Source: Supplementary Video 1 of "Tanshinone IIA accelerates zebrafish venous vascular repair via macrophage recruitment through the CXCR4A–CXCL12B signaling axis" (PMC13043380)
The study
The authors use a two-photon microscope's infrared laser to target a tail vein in living zebrafish at 72 hours post-fertilization, then study vessel repair, macrophages and the effect of tanshinone IIA, a compound from the plant Salvia miltiorrhiza.

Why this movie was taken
It belongs to the setting up of the injury model, before the drug tests; no drug treatment is mentioned for it. The file has no caption, but the text cites this video there. The line is Tg(flk1:eGFP; gata1:dsRed): green marks the blood vessels (endothelium), red marks red blood cells. The fish is held in carboxymethyl cellulose. Single panel, both channels merged. The red ellipse marks the stretch of vessel chosen as the laser target; the label "1S" beside it is not explained. The methods give 920 nm light for 2 s on a 110 µm stretch; when in the clip the laser fires is not stated. Scale bar 110 µm. The printed clock runs from 0 to about 20.2 s over 291 frames, about 0.07 s apart.

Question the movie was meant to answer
What happens, if anything, to the vessel signal and the red blood cells in and around the marked region during the recording?

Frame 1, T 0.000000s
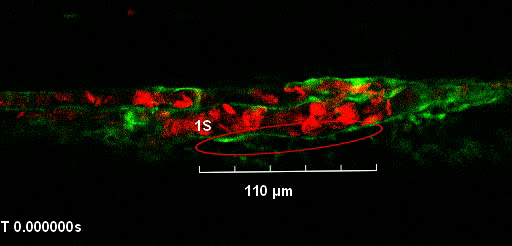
The tail circulation of a 72-hour zebrafish larva is a simple closed loop: the heart drives blood tailward through the caudal artery, and blood returns through the wider, lower-pressure caudal vein beneath it. A single layer of endothelial cells, marked by flk1:eGFP, lines both vessels. Nucleated red cells, marked by gata1:dsRed, report where blood is and whether it moves. At this age the vein has little supporting wall, so endothelial cells and their junctions do most of the work of holding blood in. The experiment probes that barrier by aiming focused infrared light along the vein's outer wall. Damage could appear as a gap in the endothelium, escaping red cells, or stalled and clumped blood; loss of eGFP alone could be merely bleaching.

At clock zero the barrier looks intact. Two red-cell-filled channels run side by side, separated by endothelium, and the lower one, presumably the vein, carries crowded red cells. Its outer wall crosses the ellipse as a thin, nearly continuous eGFP line, dimmer in places, and red cells lie on its luminal side with no clear leak beyond. Their ragged, block-like outlines probably reflect cells moving during the scan, but one frame cannot establish flow.

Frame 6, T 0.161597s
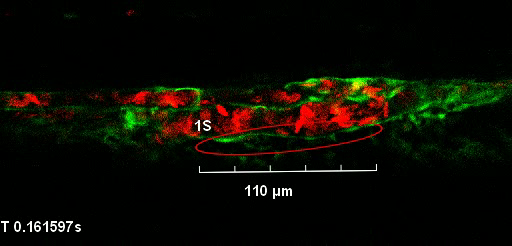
Blood is flowing through both limbs of the tail loop, in opposite directions, so this is a live circulation before any visible injury. In the upper channel, a cluster of gata1:dsRed cells advances about 15-20 µm toward the tapering end of the vascular bed in 0.16 s, roughly 100 µm/s. Below it, a distinct red cell travels only about 4 µm the other way, near 25 µm/s, and its neighbours drift with it. This supports the earlier reading of artery above and vein below. The slower return fits a wider, lower-pressure vessel, though cells near a wall also lag, and 0.16 s covers only part of a heartbeat.

Red cells in the artery also pass the short endothelial strand that seems to cross it, so that strand probably lies over or beside the lumen and does not block it.

Within the ellipse, the eGFP-marked venous wall keeps its course and no red cells cross it. Neither a breach nor stalled blood is evident.

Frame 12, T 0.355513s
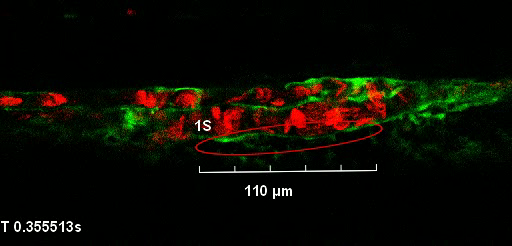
Both limbs of the tail loop keep moving, and the red cells now seem to pass through the artery more slowly. Arterial gata1:dsRed clusters advance about 8-15 µm in 0.19 s, or roughly 45-80 µm/s depending on the cell, compared with about 100 µm/s before. A beating heart would make arterial speed rise and fall like this, but the interval is too short to show a cycle, and cells at different depths in the lumen also differ in speed.

In the vein, the elongated red cell drifts steadily the other way by about 4 µm, near 20 µm/s, and larger neighbours go slightly faster. That constancy fits a low-pressure vessel in which the heart's pulse has been damped.

One arterial cluster now overlaps the endothelial strand. Some red signal lies just beyond it, which is compatible with my earlier reading but does not prove passage.

The eGFP-marked wall in the ellipse is unchanged and retains the blood, so no injury is visible.

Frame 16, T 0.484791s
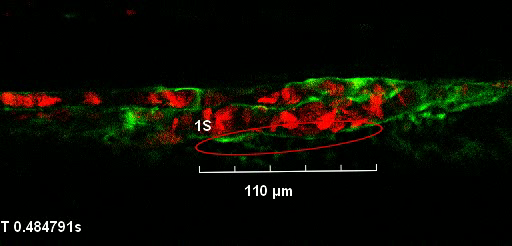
The arterial red cells now move faster, and venous return speeds up with them, as expected if a heartbeat's pressure wave reaches both limbs of the loop. Arterial gata1:dsRed cells advance about 17-25 µm toward the tapering end in 0.13 s, roughly 130-190 µm/s. Venous cells drift about 5-6 µm the other way, near 40-50 µm/s, about double the earlier rate. I earlier called venous flow steady and its pulse damped, but this acceleration suggests that some pulsation survives the tail bed. One rise does not establish a heart cycle, and the slower arterial figures may partly reflect mismatched cells.

One arterial cell reaches the endothelial strand, overlaps it, then emerges beyond as a dimmer signal, probably leaving the focal plane. This now supports a lumen open past the strand.

Inside the ellipse, the eGFP-marked venous endothelium is unchanged and still contains the faster-moving red cells, so there is no visible injury.

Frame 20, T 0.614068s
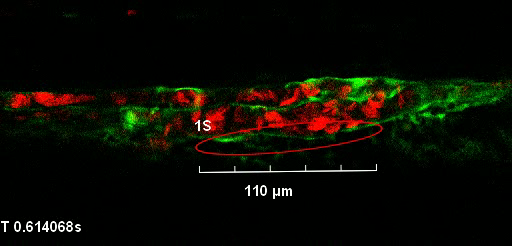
The surge has passed its peak in the artery while venous return reaches its own, as if the pressure wave that crossed the artery earlier is only now passing through the tail bed. Upstream of the endothelial strand, gata1:dsRed cells advance about 16-19 µm in 0.13 s, falling from roughly 145-170 µm/s to 105-120. The clearest venous cell moves back about 9 µm and peaks near 65-70 µm/s at about 0.55 s, shortly after the arterial peak at about 0.45 s. A venous rise lagging the arterial one would fit a pulse delayed and damped by distal vessels, but less than a second cannot establish a cycle.

Near the turn of the loop, arterial cells cover only about 13-14 µm, near 105 µm/s. Flow probably slows where the lumen widens or divides, although cells moving in depth would also look slower.

Another red cell now straddles the strand and emerges beyond it, further evidence that the lumen is open there.

The eGFP-marked venous wall in the ellipse keeps its course and holds the faster blood, so no injury is visible.

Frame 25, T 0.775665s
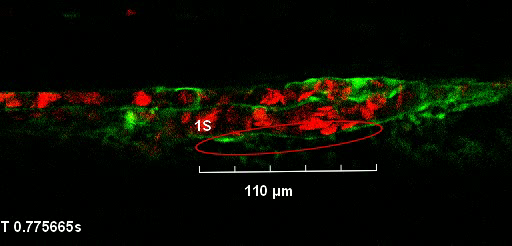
The heartbeat's fast phase is ending, and both limbs of the tail loop lose speed together. A gata1:dsRed cell upstream of the endothelial strand advances about 14 µm in 0.16 s, but unevenly, dropping from roughly 110 µm/s to 55-65. In the vein, the red cell above the ellipse drifts back about 7 µm, slowing from some 60 µm/s to around 32. Neither stream stops or reverses, probably because elastic arterial recoil and residual pressure keep blood moving between beats.

A slow phase near 0.26 s, a surge near 0.45 s and slowing again now suggest a cycle of a little over 0.5 s, near 2 beats per second. The two limbs slow so nearly together that any venous lag must be short, a few hundredths of a second.

The slowing is not confined to the marked vein, so it need not imply injury: the eGFP-marked wall in the ellipse is unchanged and no red cells have escaped.

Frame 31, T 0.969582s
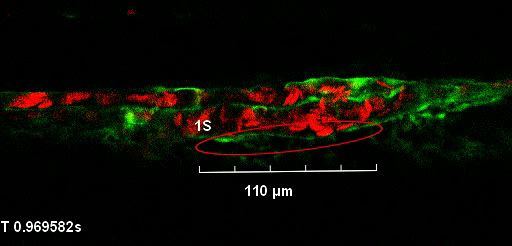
The next heartbeat reaches the tail, and both limbs of the loop pick up again after a brief lull. gata1:dsRed clusters in the artery creep at roughly 45-60 µm/s around 0.8 s, then gain speed to about 95-125 µm/s by the end. Trough to trough, about 0.26 to 0.80 s, is some 0.54 s, or about 1.9 beats per second, though two troughs are still few.

The clearest venous cell above the ellipse drifts the other way by about 7 µm and speeds up from about 30 to nearly 50 µm/s, within a few hundredths of a second of the artery. The pulse therefore crosses the tail bed weakened but with little delay. Fainter red cells just beneath the artery, farther toward the head, hardly move. They may lie in sluggish blood at the vessel edge or outside the stream, but are too far from the target to suggest injury.

The eGFP-marked wall in the ellipse is unchanged, with no escaped red cells.

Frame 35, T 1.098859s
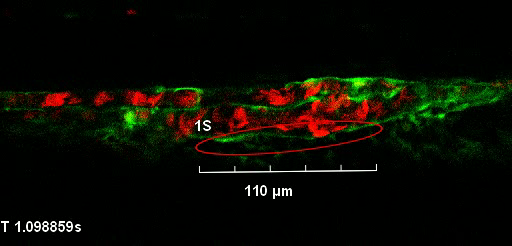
The second surge is at its crest, and artery and vein share it almost in step. Well upstream of the endothelial strand, gata1:dsRed clusters advance about 16 µm in 0.13 s, at 110-130 µm/s, while cells closer to the strand already ease from about 95 to 75. The clearest venous cell above the ellipse drifts back some 6 µm, easing from nearly 50 to about 40 µm/s. The vein therefore crests with the artery, without a clear delay.

The arterial cell approaching the strand slows and its front squares off there, with little red signal just beyond. Since earlier cells emerged dimly past it, the vessel probably bends out of the focal plane here, but this interval adds no new proof of passage.

Near the tailward end of the ellipse, red cells drop about 5-6 µm ventrally through a gap in the endothelial partition between the two vessels. This gap is thus an open connection that delivers arterial blood straight into the targeted vein.

The eGFP-marked venous endothelium there is unchanged, and no blood escapes.

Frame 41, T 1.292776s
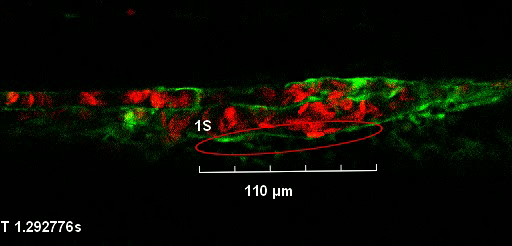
The second full heartbeat in this recording is running down, and arterial and venous flow slow together again. Upstream of the endothelial strand, a gata1:dsRed cluster advances about 21 µm in 0.19 s, but falls from roughly 130 µm/s to about 85. The clearest venous cell above the ellipse drifts back about 6 µm, slowing from about 40 to the low 20s, and is slowest at the end. Slow phases around 0.26, 0.80 and now towards 1.3 s fit a cycle of a little over 0.5 s.

A dim red cell comes into view about 30 µm past the strand and travels on at roughly 60-80 µm/s, becoming clearer. Blood therefore does get past the strand; the artery probably leaves the focal plane there and returns, so the squared-off cell seen earlier need not mean obstruction.

In the ellipse, a red cell slides along the inside of the venous endothelium, whose eGFP line is unchanged; nothing has leaked or stalled.

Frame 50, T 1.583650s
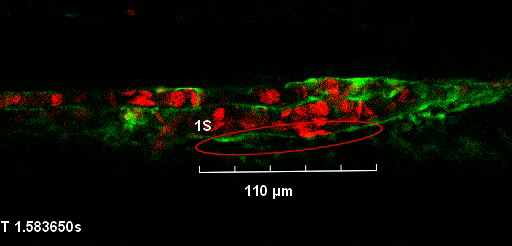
The lull between heartbeats bottoms out at about 1.3-1.4 s, then arterial and venous flow recover almost together. A gata1:dsRed cell past the endothelial strand travels about 20 µm in 0.29 s at an uneven 50-100 µm/s, while a second cell comes into view behind it and by the end moves at about 110 µm/s. It brightens as it advances, which supports an artery that dips out of the focal plane and returns.

The clearest venous cell above the ellipse drifts back about 7-8 µm, at 20-27 µm/s until roughly 1.45 s, then reaching about 35. With slow phases near 0.26, 0.80 and 1.35 s, the beat is regular at about 0.55 s, and the vein follows the artery by no more than about 0.05 s.

At the gap near the turn, more red cells drop from artery to vein, so the direct connection stays open.

The red cell against the targeted venous wall shifts only about 5 µm, as expected in slow blood near the endothelium. The eGFP line beneath it keeps its course and no red cell crosses it, so the lull is not evidence of injury.

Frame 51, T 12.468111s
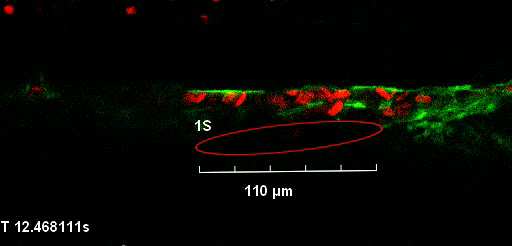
By 12.47 s the targeted vein is no longer visible as a blood-filled vessel. Its eGFP-marked outer wall is missing along the ellipse, and the crowded gata1:dsRed cells above it are gone, leaving only a faint speckle. Bleaching of endothelial eGFP alone would not empty the lumen of red cells, so the laser may have fired in the unseen 10.9 s and the vein may have ruptured, emptied or collapsed.

However, both vessels also fade well headward of the target, while the remaining upper vessel wall sits about 4 µm lower. The tail has therefore probably moved or tilted out of the focal plane, perhaps by twitching, and this could explain much of the loss.

Red cells persist in the upper channel and near the turn of the loop, but one frame cannot show whether they flow. Isolated red cells above the main vessels could lie in dorsal vessels or have escaped; no pool beside the target shows bleeding.

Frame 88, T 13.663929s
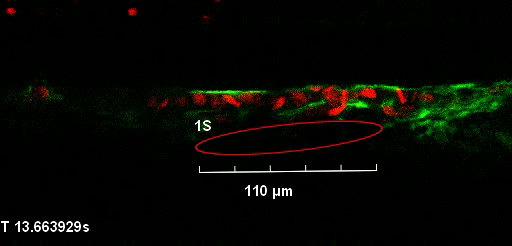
Arterial blood still pulses tailward but at only about a third of its earlier speed, the strongest evidence so far that the tail circulation itself is disturbed. Above the headward part of the target, gata1:dsRed cells surge to about 45-60 µm/s near 12.65 and 13.2 s and sink to about 10 between, averaging 25-30 µm/s against about 85 before. The 0.55 s spacing matches the original beat, so the heart has kept its rate. Flow weakens toward the tail: beyond the turn, peaks fall from about 30 to 22 µm/s and cells nearly stop by 13.6 s. The cells run unbroken past the place where the transverse strand lay, so it was no barrier.

Red cells now crowd above the sloping endothelial partition. At its gap, where blood dropped into the vein before, one or two form a stretched hook that does not pass through. Blocked venous outflow would do this; a weaker heartbeat could contribute.

The targeted vein has not refilled, with only faint gata1:dsRed speckle in the ellipse. That argues against a momentary twitch, but endothelium headward of the target is missing too, so a lasting tilt could still hide the vein. The isolated dorsal cells barely shift, so they are not in flowing blood; no bleeding is visible.

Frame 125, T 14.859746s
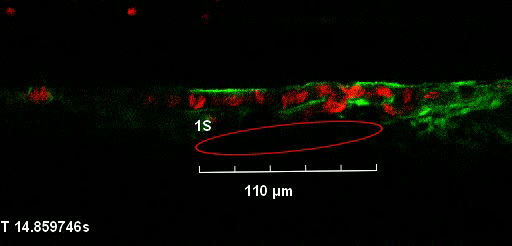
Arterial blood keeps advancing tailward in steps, and the steps shrink toward the turn, as if a beating heart were pushing against high resistance. Surges come near 13.75, 14.3 and 14.85 s, still 0.55 s apart, so the heart's rhythm is unchanged, though a weaker stroke remains possible. Above the headward part of the target, gata1:dsRed cells reach about 40-60 µm/s at each surge, nearly pause between and average about 20. Above the sloping endothelial partition they peak at only 20-30 µm/s and average about 8, and beyond the gap they barely reach 10.

Upstream cells therefore gain on those ahead and pack together. At the gap, the hooked red signal becomes a compact two-lobed mass: an upper cell is pressed about 5 µm ventrally while the lower lobe stays put. The doorway from artery to vein seems plugged, or opens into a vein that accepts little.

The arterial wall drifts about 2 µm dorsally, partly reversing its earlier drop, yet the targeted vein remains empty of visible cells. Endothelium headward of the target is also still out of view, so emptying and tilt cannot yet be separated. No bleeding is visible.

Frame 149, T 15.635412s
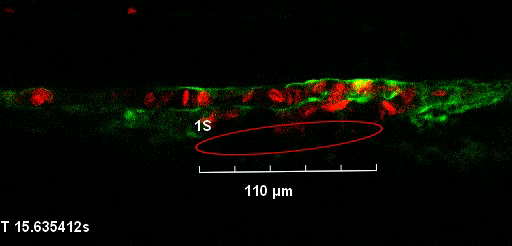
The artery keeps its beat, and the latest surge is a little stronger. gata1:dsRed cells above the headward part of the target reach about 40 µm/s near 14.9 s, slow to about 10 near 15.2 s, then reach 50-70 near 15.43 s. Above the sloping endothelial partition, peaks stay below 30 µm/s and one cell gains only about 8 µm in 0.78 s. Resistance may be easing or the heartbeat strengthening, but flow remains well below its early speeds and still fades toward the turn.

From about 15.5 s, dim red signal appears beneath the artery, in the former venous territory and the upper part of the ellipse. Other endothelium brightens headward as part of the arterial roof and the dorsal cells dim, so the tissue is probably shifting through the focal plane. Some blood therefore lies near the target, either retained in a narrowed vein or leaked.

The lower lobe of the mass in the gap now trails headward beneath the partition, perhaps entering the venous side or just coming into focus. The eGFP-marked outer wall has not reappeared, so a breach remains possible but unproven.

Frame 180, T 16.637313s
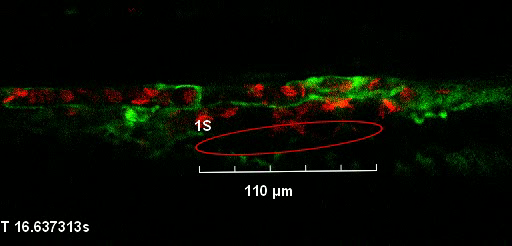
The artery keeps pulsing weakly, while the return limb has stalled at the target and only creeps beyond it. A gata1:dsRed cell in the artery, headward of the ellipse, surges to about 50 µm/s near 16.0 s, nearly stops by 16.35 s and steps again near 16.5 s. A cell farther tailward makes a similar step, so pressure still travels along an open lumen. The transverse eGFP line sharpening between them is therefore probably not a complete barrier.

Red signal in the gap and the upper ellipse clears but moves less than 1 µm. This fits packed or clotting red cells, inside a damaged vein or just outside it. Just headward of the ellipse, red cells beneath the artery creep about 3 µm headward in 0.75 s, so some venous blood still drains toward the heart.

The dorsal cells fade as the endothelium headward of the target, the partition and the tail vessels regain their starting brightness within about 2 µm of their first positions, so roughly the original plane is back. Yet the outer venous wall is missing along about 115 µm, close to the length of the ellipse, with surviving endothelium at both ends. Tilt is now a poor explanation. Local bleaching could remove eGFP but not the stream of red cells, so real wall disruption is favoured.

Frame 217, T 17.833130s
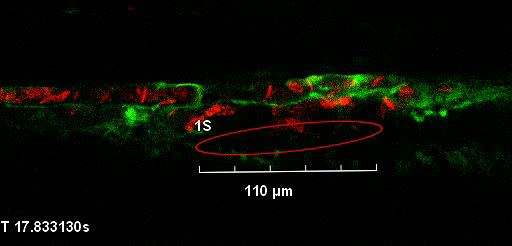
The artery is still pulsing, but it receives red cells faster than its tailward end passes them on, so blood packs up headward of the target. A dim gata1:dsRed cell there barely moves until about 17.0 s, steps forward some 9 µm, pauses near 17.3-17.4 s, then advances another 10-12 µm. Behind it a dense train of cells enters, close-packed, moving two to three times as fast. Cells nearest the transverse eGFP line gain only about 4 µm before fading there. High outflow resistance would explain this, though cells could also leave through an unseen branch.

Below the artery, at the headward end of the ellipse, red cells brighten and slip about 5-6 µm headward and a little ventrally, near 5 µm/s. They keep the vein's normal direction, so a remaining venous channel is more likely than a leak. The cells in the gap and in the ellipse itself shift by less than 1 µm, as packed or clotting cells would.

The eGFP-marked outer wall is still missing, but no red cells spread ventrally beyond the ellipse, so open bleeding is not shown.

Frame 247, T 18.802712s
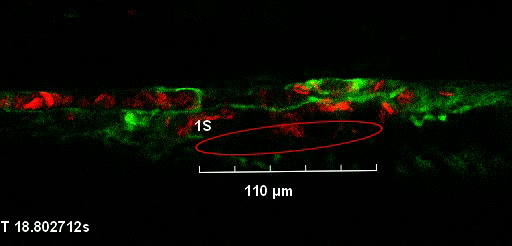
The heart still drives pulses into the artery, but those pulses now mostly compact the blood upstream of the target. Well headward of it, a gata1:dsRed cell stalls until about 18.0 s, surges at 60 µm/s or more near 18.2 s, nearly stops, then surges again near 18.75 s, gaining about 25 µm overall. The surges, 0.55 s apart, match the original beat. Nearer the transverse eGFP line a cell gains only about 11 µm. Cells fade as they reach the line, as they did before injury, and blood was seen streaming past this place when the focal plane lay differently. The main resistance therefore probably lies farther on, at the turn, where the red cells packed in the gap between artery and vein stay put as trapped or clotting cells would.

Beneath the artery, red cells at the headward end of the ellipse creep another 4-5 µm headward, so some venous drainage persists. Their ventral slip is largely tissue movement, since the endothelium sinks 2-3 µm with them. The targeted wall remains missing, without visible spread of blood beyond it.

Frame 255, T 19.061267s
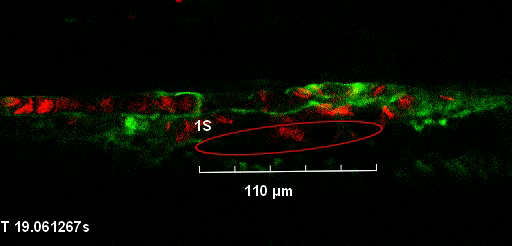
The surge that crested near 18.75 s is fading, and its push visibly squeezes arterial red cells together well headward of the target. A trailing gata1:dsRed cell runs up against the bright cell ahead and merges with it in view. The rear of the pair advances about 8 µm, mostly before 18.93 s at 40-80 µm/s and then at 10-15, while its front stays in place. More cells follow, one gaining about 7 µm at 40-50 µm/s before slowing, yet a dimmer cell ahead gains only about 1 µm. This fits pressure compacting cells behind a high-resistance outlet, although some cells may simply overlap in depth. None is seen crossing the transverse eGFP line.

Beneath the artery, the elongated red streak at the headward end of the ellipse separates into patches and slips about 1 µm headward, near 4-5 µm/s, so slow venous drainage continues there. The mass in the gap and the cells in the ellipse do not move relative to the surrounding endothelium, which sinks 2-3 µm and carries them ventrally. The targeted wall remains missing, with no spreading blood.

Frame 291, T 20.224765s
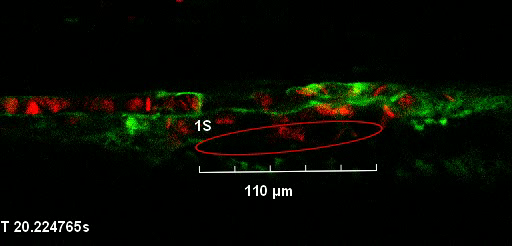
The heart is still pushing blood into the artery in pulses, while the blood at the target stands still and venous drainage headward of it fades to a slow creep. Well headward of the target, a gata1:dsRed cell advances at about 45 µm/s until 19.26 s, then nearly stops by 19.64 s. Farther tailward, a thin red cell, probably a flat disc turned edge-on, holds still before stepping about 7-9 µm between 19.8 and 20.03 s. A rounder cell closes up behind it, and none is seen crossing the transverse eGFP line, which fits continued compaction behind a high-resistance outlet.

Beneath the artery, the mass in the gap and the cells in the ellipse move less than 1 µm in 1.1 s. The endothelial landmarks are steady too, so this stasis is not masked by tissue drift. It fits trapped or clotting cells. Just headward of the ellipse, however, red cells still shift 2-3 µm headward, at about half their earlier rate, so the vein beyond the target still drains slightly.

The recording ends with the targeted wall still missing and no spreading blood. Loss of venous flow through the target is well supported; rupture is probable but unproven, because its onset went unseen.

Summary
Blood in the larval tail runs tailward through the caudal artery and returns through the wider caudal vein, driven by each heartbeat and contained by a single endothelial layer. From 0 to 1.58 s the loop was open. Arterial gata1:dsRed cells surged and slowed between about 45 and 185 µm/s, venous cells returned at about 15-70 µm/s, and both followed a beat of about 0.55 s, the vein lagging by under 0.05 s. Cells also dropped from artery to vein through a gap in the partition near the turn. The recording skips from 1.58 to 12.47 s. By then the wall in the target and the crowded blood above it had gone from view, and arterial flow averaged about 30 µm/s, a third of its earlier value. It kept pulsing every 0.55 s and fell further, to about 15 µm/s near the target. From about 15.5 s, as the original focal plane returned, red cells became visible in the former venous territory: those in the gap and the ellipse stayed still, while those just headward crept on at 2-5 µm/s. Arterial cells packed together headward of the target. The likeliest account is that venous injury blocked return flow, raising resistance while the heart kept beating.

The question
The movie answers it largely. The marked wall signal disappears along about 115 µm, close to the length of the ellipse, and moving venous blood is replaced by sparse red cells that are stationary at the target, while arterial flow slows and compacts. Compare 0, 0.78 and 1.58 s with 16.64 and 20.22 s. In those late frames the headward endothelial patch, the artery-vein partition and the wall on either side of the target are back near their starting brightness, so general fading or tilt cannot explain the loss, although tilt does confuse 12.47 to about 15.5 s. Bleaching could explain lost eGFP but not stalled blood. The frames do not show a breach forming, red cells crossing the wall or a spreading pool, and the laser firing was unseen, so loss of flow is well supported but rupture is only probable.

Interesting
1. The heartbeat does not change. Its period is 0.55 s before and after the gap in the recording, although flow falls to a third or less, so outflow resistance probably rose. I am fairly confident that rate was kept; a weaker stroke remains possible. Filming heart and tail together, with sham irradiation as a control, would separate them.

2. The gap that fed the vein directly from the artery holds a mass of red cells from 12.47 s, which is pressed and bent by arterial pulses until about 15 s, then does not move. It may be a clot or cells trapped against a collapsed vein. In other 3-day larvae a laser-injured caudal vein occluded in about 20 s on average [PMC7826895], and at most 18.6 s pass here after the last intact frame, so clotting is plausible but a guess. Thrombocyte and fibrin reporters and an anticoagulant would test it.

3. Venous cells just headward of the target keep creeping headward while those in the target stand still. That suggests a residual channel draining toward the heart, with little or no supply from behind. My confidence is moderate. Circulating fluorescent dextran in a z-stack would show whether the channel is continuous and whether the target leaks.

